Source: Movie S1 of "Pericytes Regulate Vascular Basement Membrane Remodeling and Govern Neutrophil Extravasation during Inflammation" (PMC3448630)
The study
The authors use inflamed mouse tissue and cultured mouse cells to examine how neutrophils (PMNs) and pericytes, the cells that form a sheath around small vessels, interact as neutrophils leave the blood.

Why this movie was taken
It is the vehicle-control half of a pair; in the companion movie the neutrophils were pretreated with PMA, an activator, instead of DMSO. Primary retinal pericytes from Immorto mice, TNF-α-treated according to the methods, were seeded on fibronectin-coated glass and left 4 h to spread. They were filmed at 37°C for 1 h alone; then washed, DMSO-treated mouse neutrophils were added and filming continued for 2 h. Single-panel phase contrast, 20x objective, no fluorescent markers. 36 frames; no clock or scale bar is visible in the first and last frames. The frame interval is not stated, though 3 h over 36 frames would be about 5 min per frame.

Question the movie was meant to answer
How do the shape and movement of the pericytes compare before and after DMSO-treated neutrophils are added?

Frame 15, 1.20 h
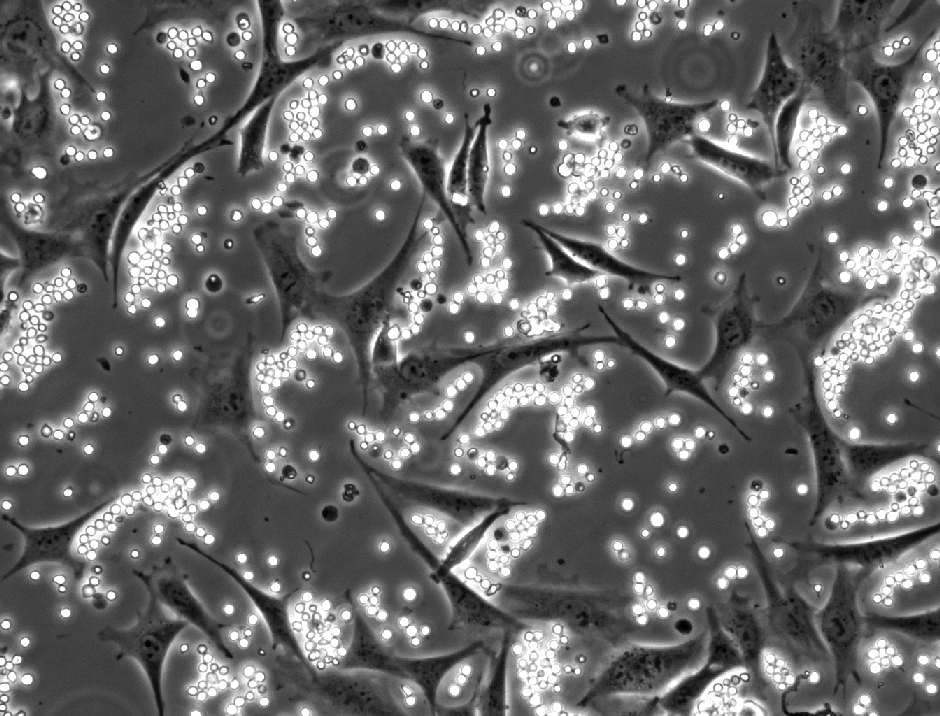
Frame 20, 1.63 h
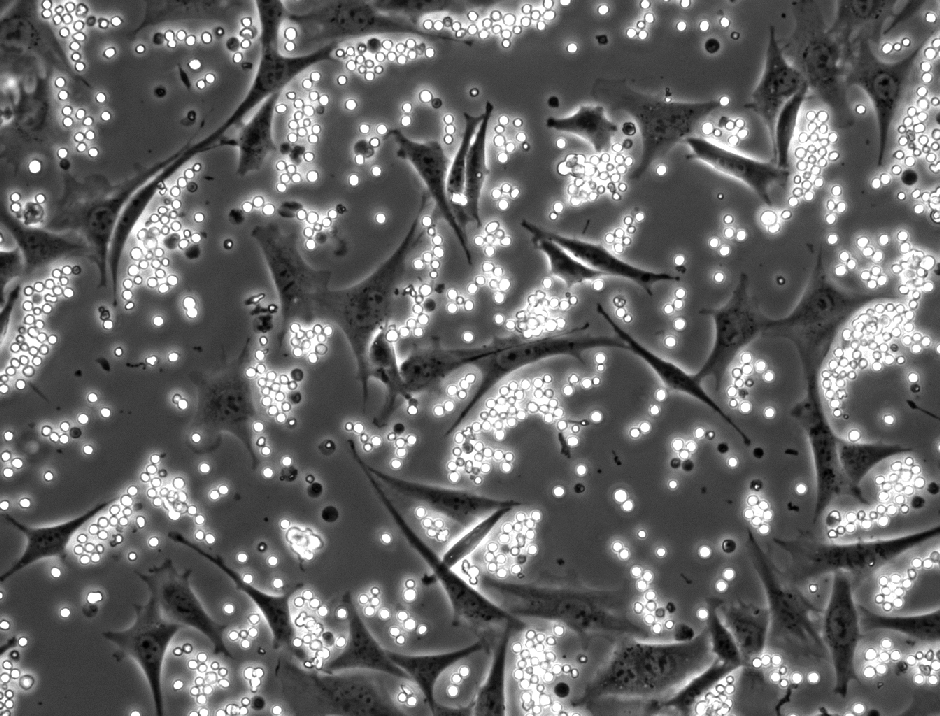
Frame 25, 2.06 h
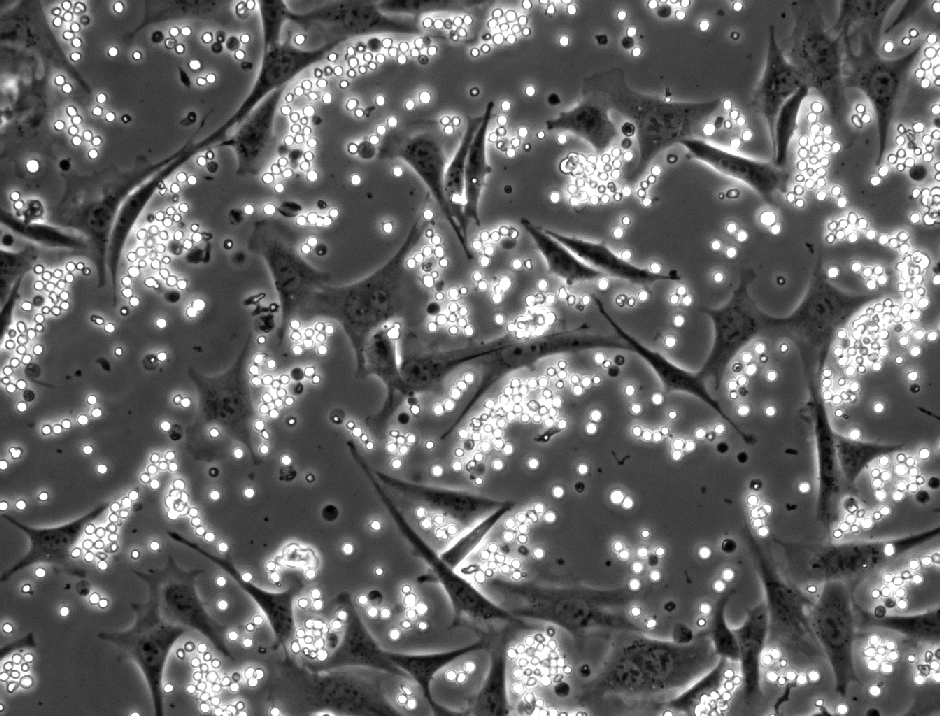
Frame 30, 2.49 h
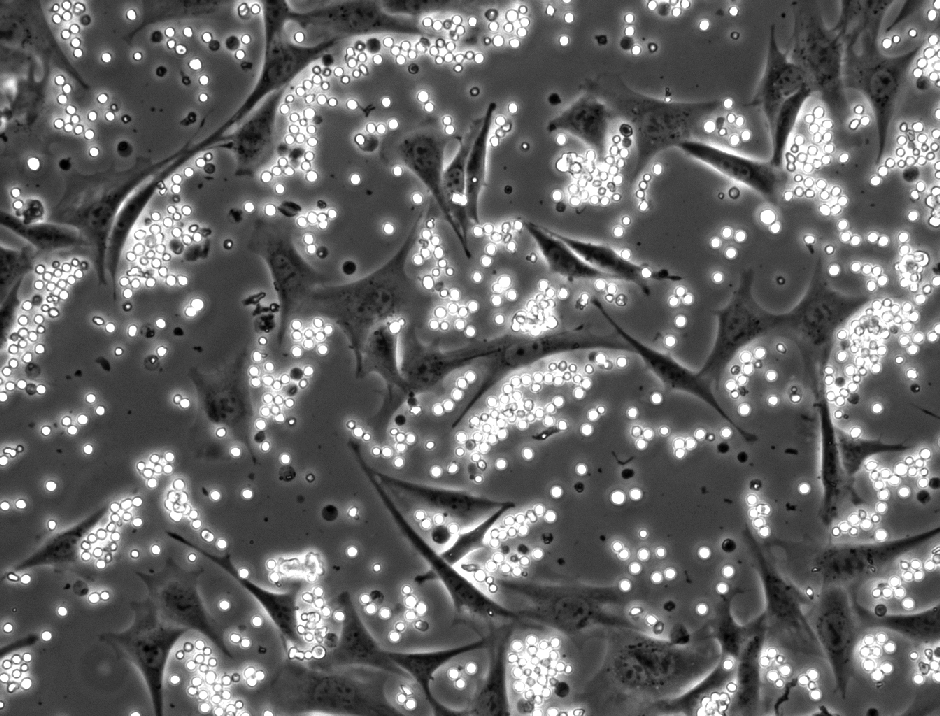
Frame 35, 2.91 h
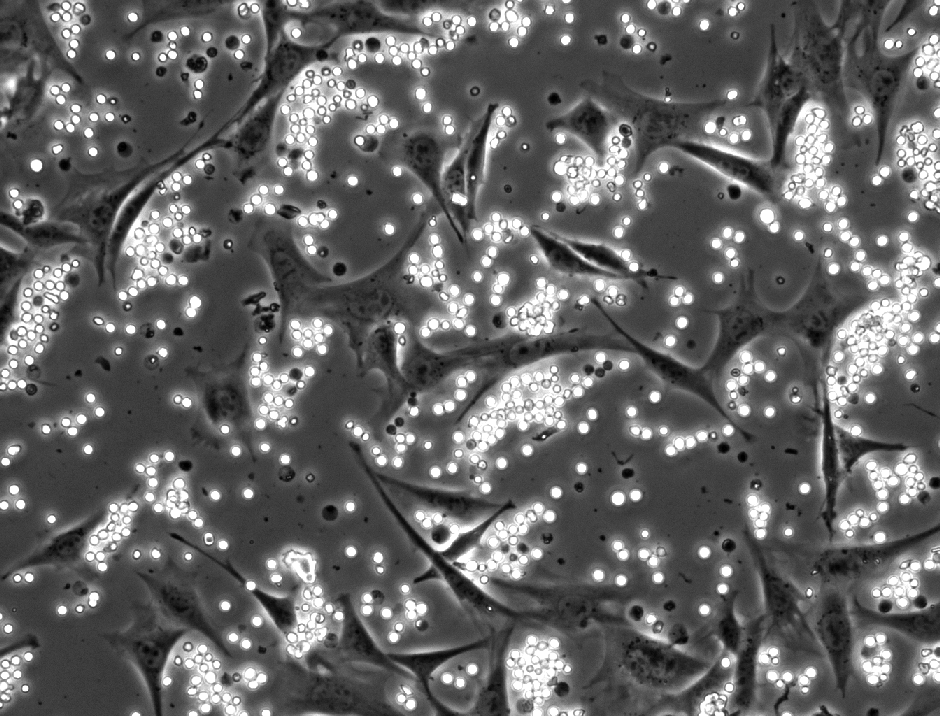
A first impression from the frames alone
Some pericytes change from spiky stars to low-contrast, arc-edged sheets after the neutrophils arrive. Seen: in the baseline the paired right-hand stars have separate pointed arms and a modest bridge. Afterward their bodies look paler and flatter, the bridge looks wider, the upper arms become faint, and the bay between them has a smooth U-shaped margin. Smooth, nearly circular arcs also border the bay below them, the star near the top right by about 2.06 h, and an upper-left bay. Established knowledge: in adherent cells, concave circular-arc edges form where contractile tension is balanced by tension along the edge between adhesions, and flattening can accompany lower cortical contractility. Inference: several cells may have slowly spread thin webs between their arms, a candidate subset-wide trend that the notes, which followed arm length and body width, may have missed. Fresh medium, time on fibronectin, or neutrophil products could cause it.

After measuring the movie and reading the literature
A few control pericytes fill in between arms
In the control movie a few vessel-support cells fill the bays between their arms with smooth-edged sheets, but the clearest case began before the neutrophils came, most cells show no lasting net spreading, and much of the paler look comes from altered imaging contrast.

The decisive test, a filmed mock wash without neutrophils, does not exist, and the counts speak against a general trend. Of 22 trackable cells or groups, 3 moved outward by more than 2 px in frames 12-20, and over frames 12-36 three advanced and three retracted.

Some of the observation is real, in three places. In the upper left, a web with a smooth concave margin fills the bay between two touching cells; its edge climbs from y 312 to 281. The star near the top right spreads from 1808 px at frame 9 to 4000-4400 px, with a thin rounded lamella. The paired stars end with a U-shaped upper bay.

The before-and-after story is weaker. The upper-left web was already advancing in baseline at about 1 px per frame. The star was broad in frame 1 (3577 px), collapsed in baseline and recovered. The pair keeps its area within tracing error, its bridge was largely webbed by frame 9, and its bodies are not clearly paler against background. The far upper-left arc was there from the start. Background and halos change with the neutrophils, although halo dimming had begun earlier.

Against this ordinary reading, 5 of 22 groups advanced and none retracted in frames 9-17, versus 2 and 1 in baseline, and two edges of the pair moved only from the addition. The mean shift in that window was 1.1 px, but 0.9 px appeared by frame 12 and may be optical, and starting tracks at frame 20 removed it. In the PMA movie the counts were 7 outward and 6 inward of 33; its thin convex lamellae are undercounted.

The paper reports no significant shape change with DMSO-treated neutrophils. Its fixed cells in this condition have stress fibres and concave edges. Its impedance traces rise briefly after DMSO-treated neutrophils, and also after PBS or DMSO alone in Fig 8A, though not in Fig 8B. Any small addition effect therefore needs no neutrophil cause.

Best reading, inferred: ordinary remodelling of recently seeded pericytes. Concave arcs reflect edge tension balanced against cortical tension and are typical of contractile cells (PMC8391736), so they do not show relaxation. Contractility, adhesion and cause are untested. What is left as new is a description of three places in one movie. Low interest.

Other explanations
(a) Small transient response to the addition step itself, about 15%. For: synchronous onset on some edges, fewer retractions in f9-17, and the paper's impedance traces show a brief rise after adding PBS or DMSO without neutrophils, like that after DMSO-PMNs (Fig 8A, 8C). Against: the Fig 8B DMSO trace falls instead, the assay is a confluent layer on gold electrodes, the movie shift is mostly within 3 frames, and the strongest web began earlier. Filmed mock wash missing. (b) Partial relaxation caused by DMSO-treated neutrophils, about 5%. For: timing only. Against: the paper reports no significant shape change; RhoA activity and phospho-MLC are the high reference in this condition, though never compared with pre-addition cells; impedance settles near 0.95 rather than falling to about 0.6 as with PMA-PMNs; stress fibres are strong in DMSO- or NaCl-PMN images. (c) Purely optical, about 5%. For: contrast changed at f10 and the 0.90 px step by f12 may be optical. Against: the bay edge moves progressively by about 30 px and the star visibly changes shape.

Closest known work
Nearest: PMC3448630 (opened by passages): same movie and cells; reports no significant shape change with DMSO-PMNs and plots, without comment in the passages read, a brief impedance rise on addition. Left as new: only the frame-by-frame description of webs in three places in one control movie. PMC8391736 (opened by passages): the same arc geometry explained by surface and line tension, in U2OS cells on micropatterns; arcs are less invaginated without NM IIB but persist without NM IIA; no neutrophils. PMC6530229 (opened by passages): review describing neutrophil-contact pericyte relaxation and a conflicting study in which gap enlargement was independent of neutrophils; no vehicle-control webbing in passages read. PMC3608600 (opened by passages): human neutrophils and pericyte monolayers; no matching shape result in passages read. PMC3616978 (not opened, abstract opening only): TNF-alpha remodels cerebral pericytes through integrins.

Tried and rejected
Tests needed but not possible: filmed mock wash, membrane or actin label, phospho-MLC, repeat of the control movie; area tracing of every pericyte was not done because neutrophil piles hide edges, so tracked edges stood in for it. Field-wide dark-area segmentation gave gains f9-14 (ratio 1.33) and f12-36 (1.14) but a loss f14-36 (0.90); rejected for S1 because uneven background is outlined as cell. Circle fits at f11-14 and f28 were corrupted by neutrophil halos. The automatic edge finder failed on lower-bay, right-wall and some upper-left lines after addition; those values were not used and the remaining edges were read with the kymograph images. First edge tracker crashed, then fixed. Tracks started at f20 kept 141 of 429 edges and gave a baseline retraction (-1.58 px, CI -2.39..-0.67) and no f9-17 advance (-0.03, CI -0.88..0.70); tracks started at f5 gave +1.05 px f9-17 (CI 0.58..1.60), so the mean effect depends on the starting frame.

